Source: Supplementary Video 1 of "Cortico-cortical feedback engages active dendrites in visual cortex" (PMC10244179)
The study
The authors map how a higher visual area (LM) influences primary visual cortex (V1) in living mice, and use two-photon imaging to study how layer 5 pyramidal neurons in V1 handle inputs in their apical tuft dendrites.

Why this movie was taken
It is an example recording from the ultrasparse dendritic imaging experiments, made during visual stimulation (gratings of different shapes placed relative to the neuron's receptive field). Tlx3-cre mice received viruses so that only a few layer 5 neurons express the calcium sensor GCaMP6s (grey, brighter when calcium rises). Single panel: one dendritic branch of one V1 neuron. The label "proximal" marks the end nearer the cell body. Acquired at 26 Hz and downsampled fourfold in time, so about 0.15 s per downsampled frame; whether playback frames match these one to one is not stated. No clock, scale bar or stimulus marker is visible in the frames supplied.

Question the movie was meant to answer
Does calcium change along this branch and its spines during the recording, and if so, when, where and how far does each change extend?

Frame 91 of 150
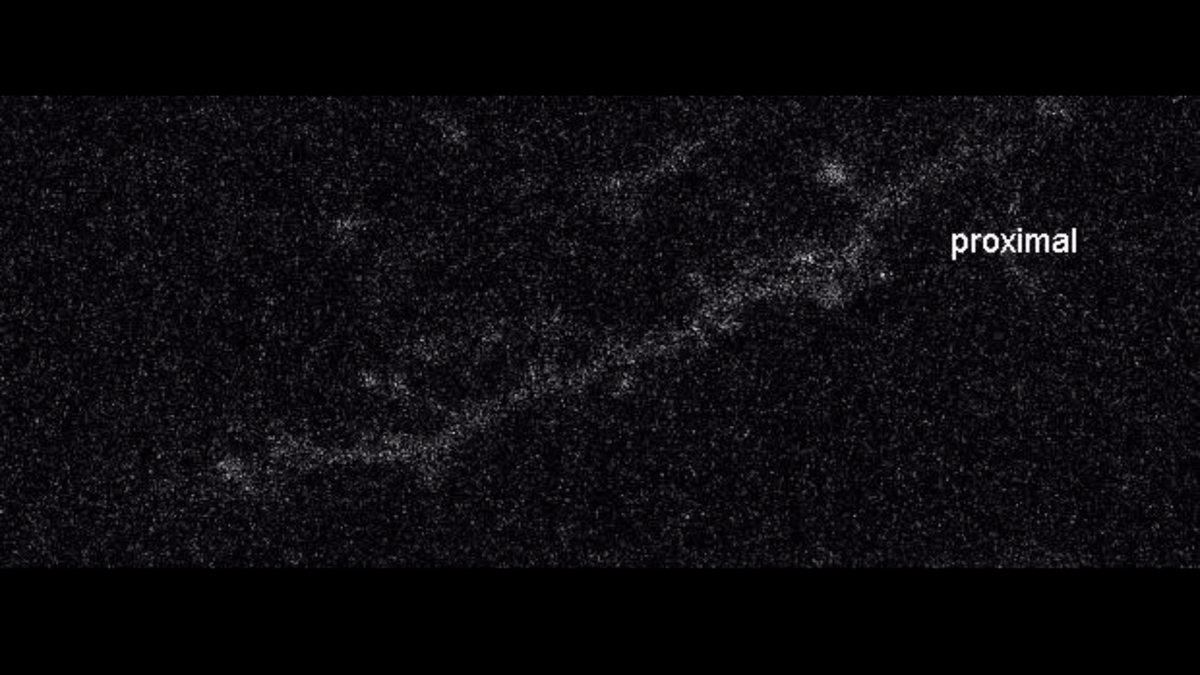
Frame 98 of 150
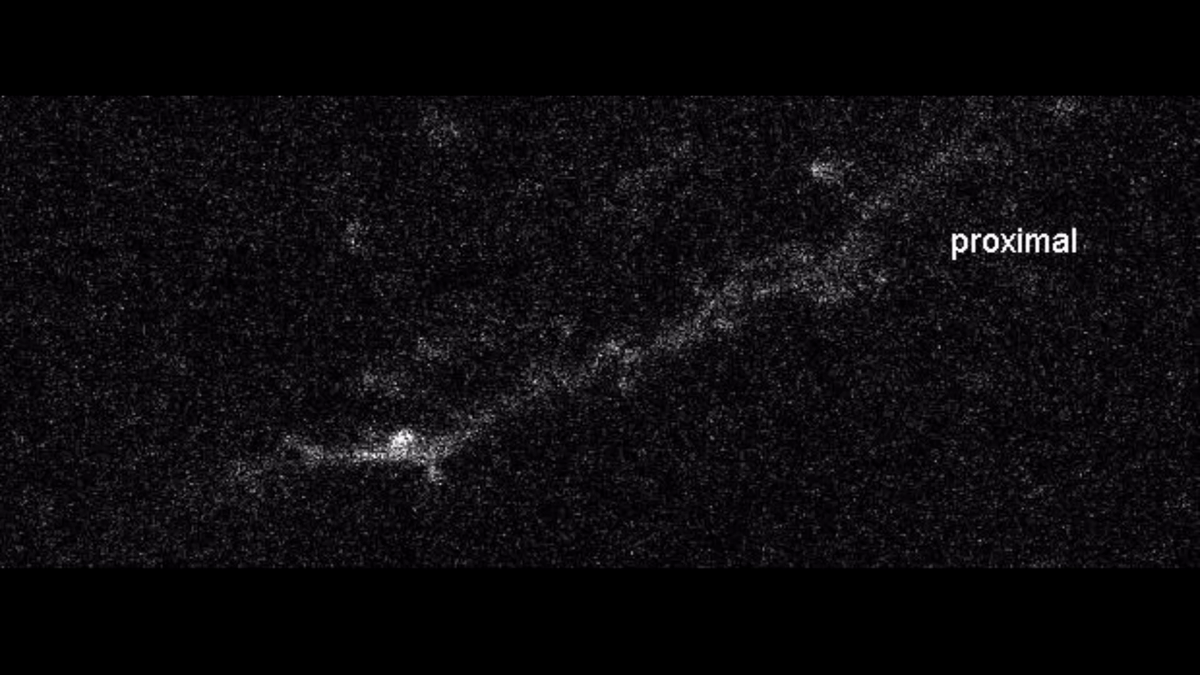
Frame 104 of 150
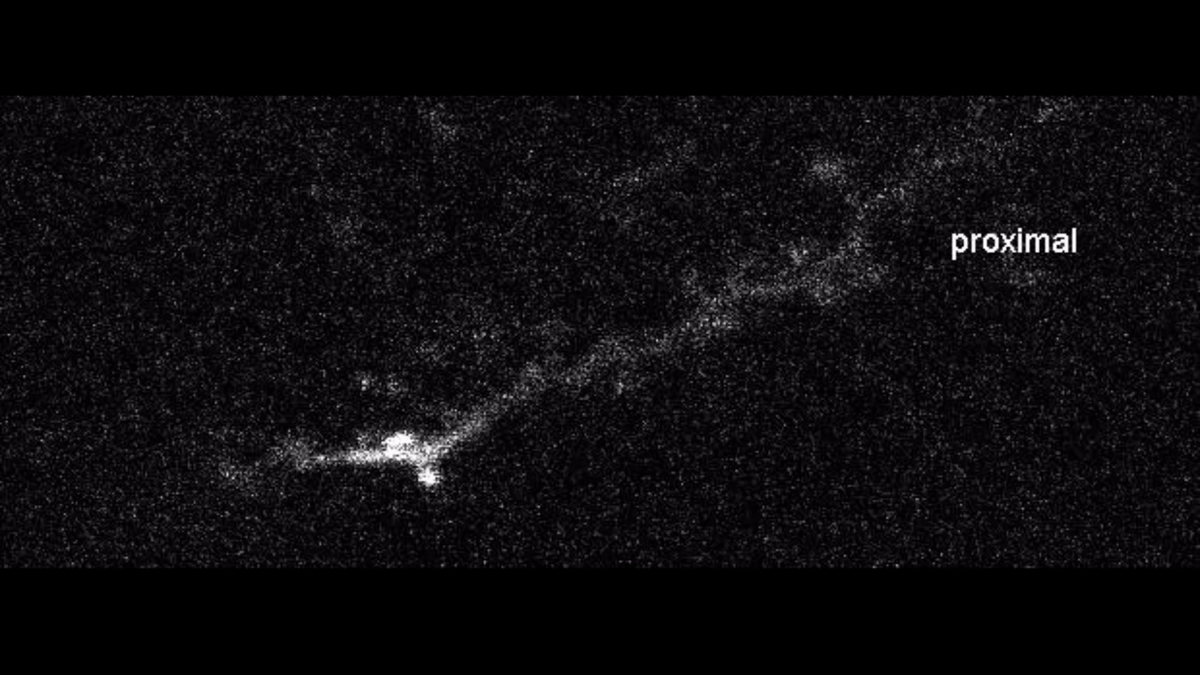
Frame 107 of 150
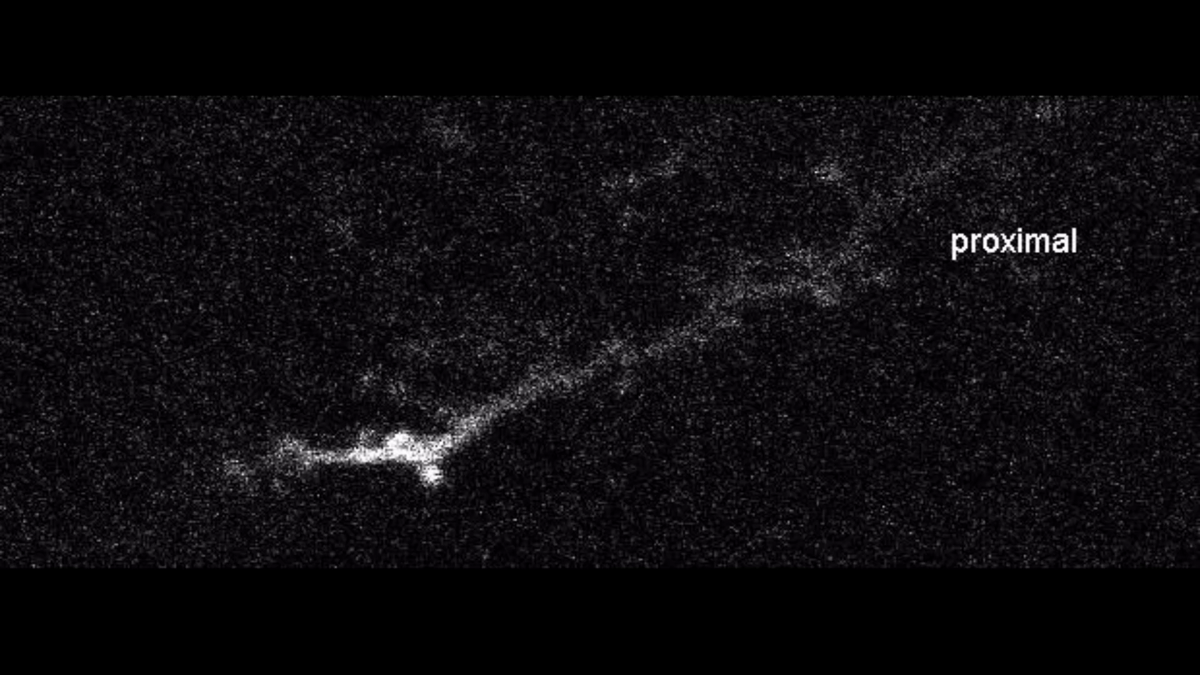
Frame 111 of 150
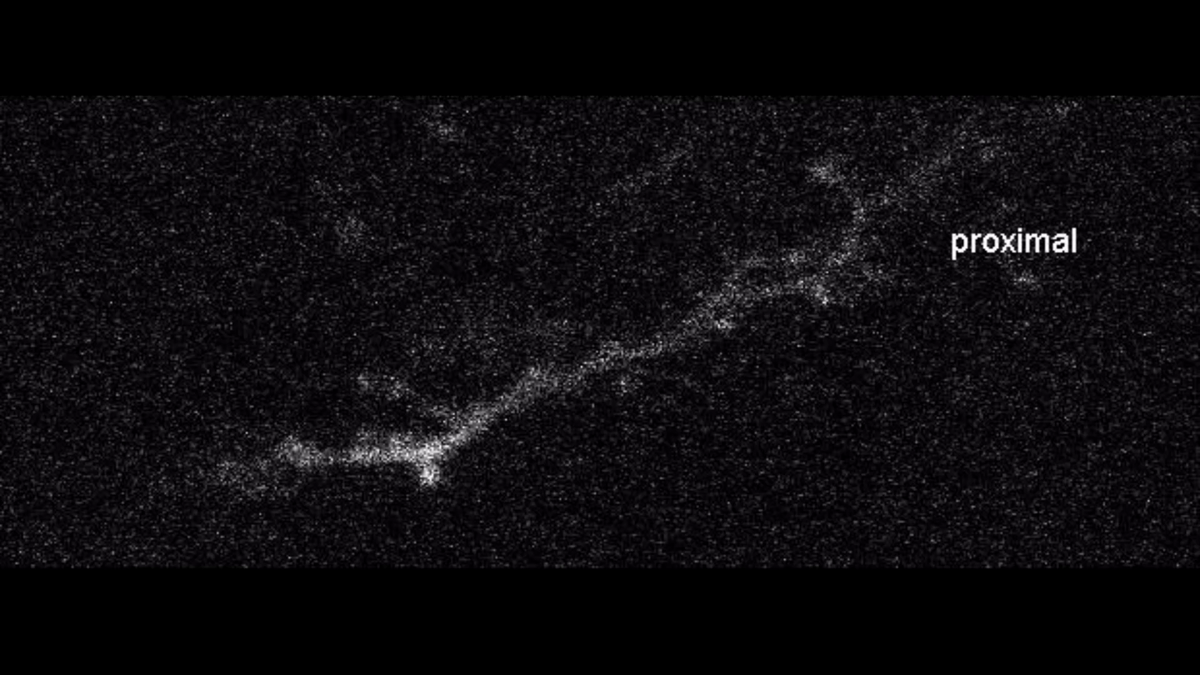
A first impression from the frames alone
Two neighbouring spines and their shaft fill together in a two-step local event that stays out of the proximal half. Seen: the distal head rises first (frames 95-98). It partly falls while the stub and shaft hold, and then both heads and the shaft rise together from about frame 102. The shaft reaches a level like that of the heads. The rise shrinks with distance, to about an eighth at the base of the mid-branch spine, where it is also later. The proximal half stays flat. Established: coincident neighbouring inputs can trigger local NMDA spikes. Inference: a second input may have tipped this segment into a regenerative event in vivo. Two leaky spines adding their calcium could look the same. The head farther from the soma leads and the one nearer the soma follows, but at about 0.15 s per frame the order of the electrical inputs is unresolved.

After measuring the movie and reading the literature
Two-step local calcium event is the paper's example
In one event on one branch, calcium rises first in a spine, then jumps in that spine, a neighbour and the dendrite between them, while the part nearer the cell body stays nearly flat; this is the example the authors describe and plot, and two leaky spines could explain most of it.

The tests that would prove a regenerative event (receptor block, uncaging, voltage imaging, raw 26 Hz data) cannot be run on this movie. What follows concerns one event on one branch.

The event is real. A spine head on the distal part of a layer 5 tuft branch brightens at frames 95-98, then sags for about four frames while the shaft and a neighbouring stubby spine hold or climb. All three rise together from about frame 102 or 103, and the shaft reaches the brightness of the heads. The signal is 4-5 um wide and fades and lags along the branch. Five of five proximal sites end 3 to 8 grey levels above baseline, late, about 5% or less of the distal rise, so 'flat' is nearly right. There are no repeated frames and little drift; clipping affects the head at its peak.

The head alone does not explain the second step: it predicts 31-54% of the shaft rise at four of four sites. Adding the stub, with its strength set by distance, predicts 72-92%. Three of four sites still fall short by about a fifth to a quarter, which a supralinear indicator, extra shaft calcium or an imperfect model could supply. The model is imperfect: fitted to the earlier head-only activity, it underpredicts the first step too, at four of four sites. The movie therefore cannot separate a regenerative event from two leaky spines.

The order of the spines is partly readable. In step 1 the head leads all four other sites, and the stub comes last. In step 2 the stub leads two of three shaft sites by about 1.3 frames and is not resolved from the head. This suggests a later input at the stub, from one trial. The order of electrical inputs is untested.

The sequence repeats in none of three other movies opened. Video 2, same branch, shows a global event; Video 4's local event has a masked onset; Video 3 was not traced.

The source paper already holds the finding. The Video 1 caption describes a single spine followed by a local multispine event. Fig. 3b shows this event, with the earlier bump and the shoulder on the rise, which my trace reproduces. The authors found 50 such events, likened them to NMDA spikes and left the mechanism open; their criteria select for these features. Left over are the spine order and an undecided summation test in one event. I score it low.

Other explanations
1. Two leaky spines adding, with diffusion and indicator nonlinearity. For: 72-92% of the rise at 4 of 4 sites with no nonlinearity; smooth, delayed decline along the branch. Against: shortfall at 3 of 4 sites; the sum also uses the stub's own signal, which may partly come from the shaft. About 0.42.
2. Stub as passive follower of a shaft event (shaft input, voltage-gated entry or store release). For: follows the shaft in step 1, tracks it later. Against: leads in step 2 at 2 of 3 shaft sites. About 0.15.
3. Artefact of motion, focus, clipping or splice. Against: checks and the authors' trace of the same shape. About 0.02.
4. Global event seen unequally. Against: proximal rise 5% or less and late; matched rises in Video 2. About 0.01.

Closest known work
PMC10244179 (opened; source and nearest): same event, plotted. Left over: spine-by-spine order and a summation test, in 1 event.
PMC6821494 (opened passages): in vivo spine and dendrite calcium including L5 tuft, motor cortex; independence and clustering, no two-spine sequence in passages read.
PMC6664352 (review, opened passages): cites branch-confined calcium for NMDA spikes in vitro.
PMC3429100 (not opened; abstract opening): two successive synaptic activations produced a typical NMDA spike; imposed stimulus.
PMC13277889 and PMC13612898 (not opened; abstract openings): tuft spikes accompanied by multiphasic synaptic activity in premotor cortex.

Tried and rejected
Equal-gain head plus stub sum: its shortfall nearer the soma (72/102, 32/55) looked like evidence for extra calcium, but it ignored that the stub lies closer to those sites. The distance-matched version removes most of it, so I withdraw that argument.
A head-only fit to frames 69-94 also underpredicts step 1 itself at 4 of 4 sites (40/59, 29/58, 20/40, 6/17), so head gain was already not constant between events and the linear model is imperfect.
The free two-source fit leaves residuals of -24 to +33 at one site.
The tight pixel-bootstrap stub lead widened under the noise model.
Normalising by the Video 2 global event did not settle linearity. Video 4 onset was abandoned because of light artefact.

